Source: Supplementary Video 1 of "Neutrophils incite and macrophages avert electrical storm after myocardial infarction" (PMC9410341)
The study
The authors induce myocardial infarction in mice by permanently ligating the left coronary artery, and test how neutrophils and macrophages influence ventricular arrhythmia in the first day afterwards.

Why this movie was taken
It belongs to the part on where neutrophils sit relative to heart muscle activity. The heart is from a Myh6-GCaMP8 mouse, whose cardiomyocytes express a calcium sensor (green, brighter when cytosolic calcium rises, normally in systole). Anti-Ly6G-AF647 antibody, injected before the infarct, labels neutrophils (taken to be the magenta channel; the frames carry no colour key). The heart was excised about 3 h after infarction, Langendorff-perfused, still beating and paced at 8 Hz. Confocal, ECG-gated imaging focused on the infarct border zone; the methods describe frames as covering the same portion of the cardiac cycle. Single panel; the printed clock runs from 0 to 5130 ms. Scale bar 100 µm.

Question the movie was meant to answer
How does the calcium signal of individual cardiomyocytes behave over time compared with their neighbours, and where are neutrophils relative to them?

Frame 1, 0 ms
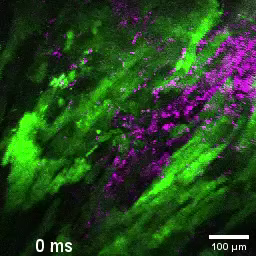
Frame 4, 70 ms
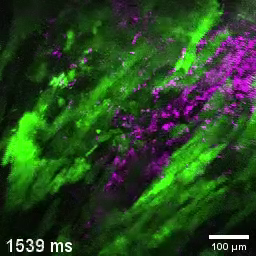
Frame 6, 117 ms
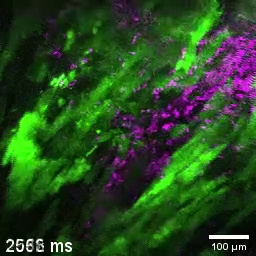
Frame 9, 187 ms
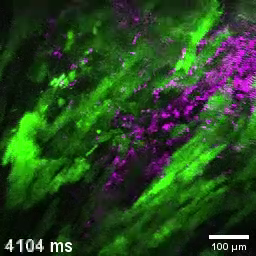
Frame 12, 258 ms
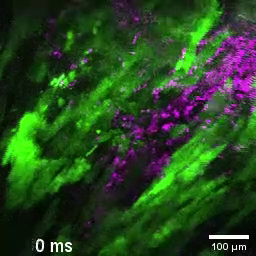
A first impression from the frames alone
One myocyte patch transiently raises its calcium signal while the adjoining bundle stays unchanged. Seen: the patch is dim from 0 to 3078 ms on the printed clock, bright at 3591 and 4104 ms, partly faded at 4617 ms and dim at 5130 ms. The adjoining bundle and the neutrophil signal do not follow. Known: a paced mouse transient normally clears within about one beat, and coupled cells sampled at one phase should look alike from frame to frame. Inference: this patch is functionally separate from its neighbours, through repeated spontaneous release, transients slipping in phase, or slow clearance. It is the clearest local departure from synchrony, and it lies beside neutrophils. The movie holds only one episode, because the 11 time points are replayed.

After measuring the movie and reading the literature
One out-of-step heart-muscle patch beside neutrophils
In one recording of a freshly infarcted, paced mouse heart, a single patch of muscle beside neutrophils brightens in its calcium signal while the muscle around it stays steady, and it is the same cell the authors already mark as their example of an asynchronous myocyte.

What cannot be settled comes first. The deposited files have no ECG, no fast scans and no second infarct field, so the mechanism, and any role of the neutrophils beside the patch, is untested. The evidence is one patch, one episode, one field.

Within that limit the observation holds. Three hours after coronary ligation, a patch of border-zone muscle sits at 84-93 grey levels, reaches 144 and 156 at 3591 and 4104 ms, and is back to 84 at 5130 ms. These values come from frames apparently stored whole by the codec, covering 8 of 11 time points; the movie replays those 11 points 20 times. The partial brightness at 4617 ms rests on predicted frames only. The same mask placed at 552 other positions never rose by more than 15%, against 75% here. The adjoining bundle is steady and barely saturated, and tissue shift at the patch is at most about 0.2 pixel in the bright frames. Red rises slightly with green, probably colour blur. In the probable control movie, 0 of 3,240 comparable windows rose by 40%, while injected patches of 20-80% were detected.

Functional separation from neighbours is therefore a fair inference, but how it arises is open. Samples are about four beats apart, so one long elevation, repeated short releases and a transient slipping against the scan look alike. Two measurements favour the last, against my reading. The interval is 13 ms longer than four nominal beats, and a band of tissue displacement drifts about 75 rows per frame, returning after about 6.4 frames, so some rhythm is not locked to the scan although the paper describes matched cardiac phase. A second spot about 57 µm away is bright at the start and again about ten frames later, close to the 9.6 frames that stepping through a beat would predict. For my reading, the patch is dim when the motion band first crosses it, and its steady neighbours would otherwise have to be non-cycling.

The source paper reports the finding. Fig. 2j-l points its arrow at this cell, calls it asynchronous and a hotspot, and cites this video; the text describes peaks that differ from neighbours and shift between cycles, with neutrophil distances from 11 fields in three mice. Nearest outside it, membrane-injured myocytes in perfused rat hearts make isolated waves that ignore pacing and decay slowly.

What is left as new is small: the full trace, the second spot, and a caution that this movie shows local calcium asynchrony without showing whether it lasts milliseconds or seconds.

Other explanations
1. A normal paced transient seen through imperfect gating, about 15-20%. For: 513 ms is four nominal 125 ms beats plus 13 ms; the drifting motion band shows an unlocked rhythm; 13 ms steps would make the bright spell only about 40 ms and the second spot's decay under 100 ms, both ordinary. The second spot's two bright phases are about 10 frames apart, close to the 9.6 frames this predicts. Against: the steady neighbours would have to be non-cycling muscle; ECG triggering is described; the probable control is flat over 200 frames; the patch does not repeat with the 6.4-frame motion rhythm.
2. Focus change or movement, about 5%. Against: at most 0.2 px shift, blue flat, neighbours flat. Purely axial, very local motion is not excluded.
3. Compression artefact, under 1% for the main rise, which is in clean frames 31 and 151. It does affect the 3078 and 4617 ms values.
4. One wave along the cell into the second spot, about 5-10%. The order fits roughly, but in clean frames the patch brightens in place, a gap separates the sites, and the spot is already bright at 0 ms.
5. Agonal waves in an irreversibly injured cell: a form of the best explanation, not separable here.

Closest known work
Nearest: PMC9410341 (opened). Same movie, same cell, same reading of asynchrony beside neutrophils. Left over: only the trace, the second spot's time course and the gating caution.
PMC9842683 (passages opened): saponin-injured myocytes in perfused rat hearts make agonal calcium waves that spare neighbours, ignore pacing and acquire a prolonged decay. Differs: chemical injury, rat, fast scanning, no neutrophils.
PMC4290493 (passages opened): calcium kinetics of adjacent myocytes in healthy, steadily paced mouse heart; no infarct.
PMC6079295 (passages opened): in vivo GCaMP6f imaging rebuilt by cardiac phase; relevant to gating.
PMC6062622 (abstract opening only): synchronised calcium release in tissue.
PMC2967435: could not be opened.

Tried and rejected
Compression artefact for the main rise: rejected with clean frames. Chance variation: 0 of 552 windows match. Saturation hiding a bundle response: rejected (1-3% saturated); the left bright blob, about 21% saturated, is less informative. In-plane motion: rejected, with an injected-shift check. Insensitive control measurement: rejected, since injected patches were found. 1:1 locking to the visible motion band: not supported, band identity assumed. Wave between the two sites: not supported in clean frames. 13 ms stepping through the beat: weakened, not excluded. Treating the 20 replays as repeats: rejected, n = 1.

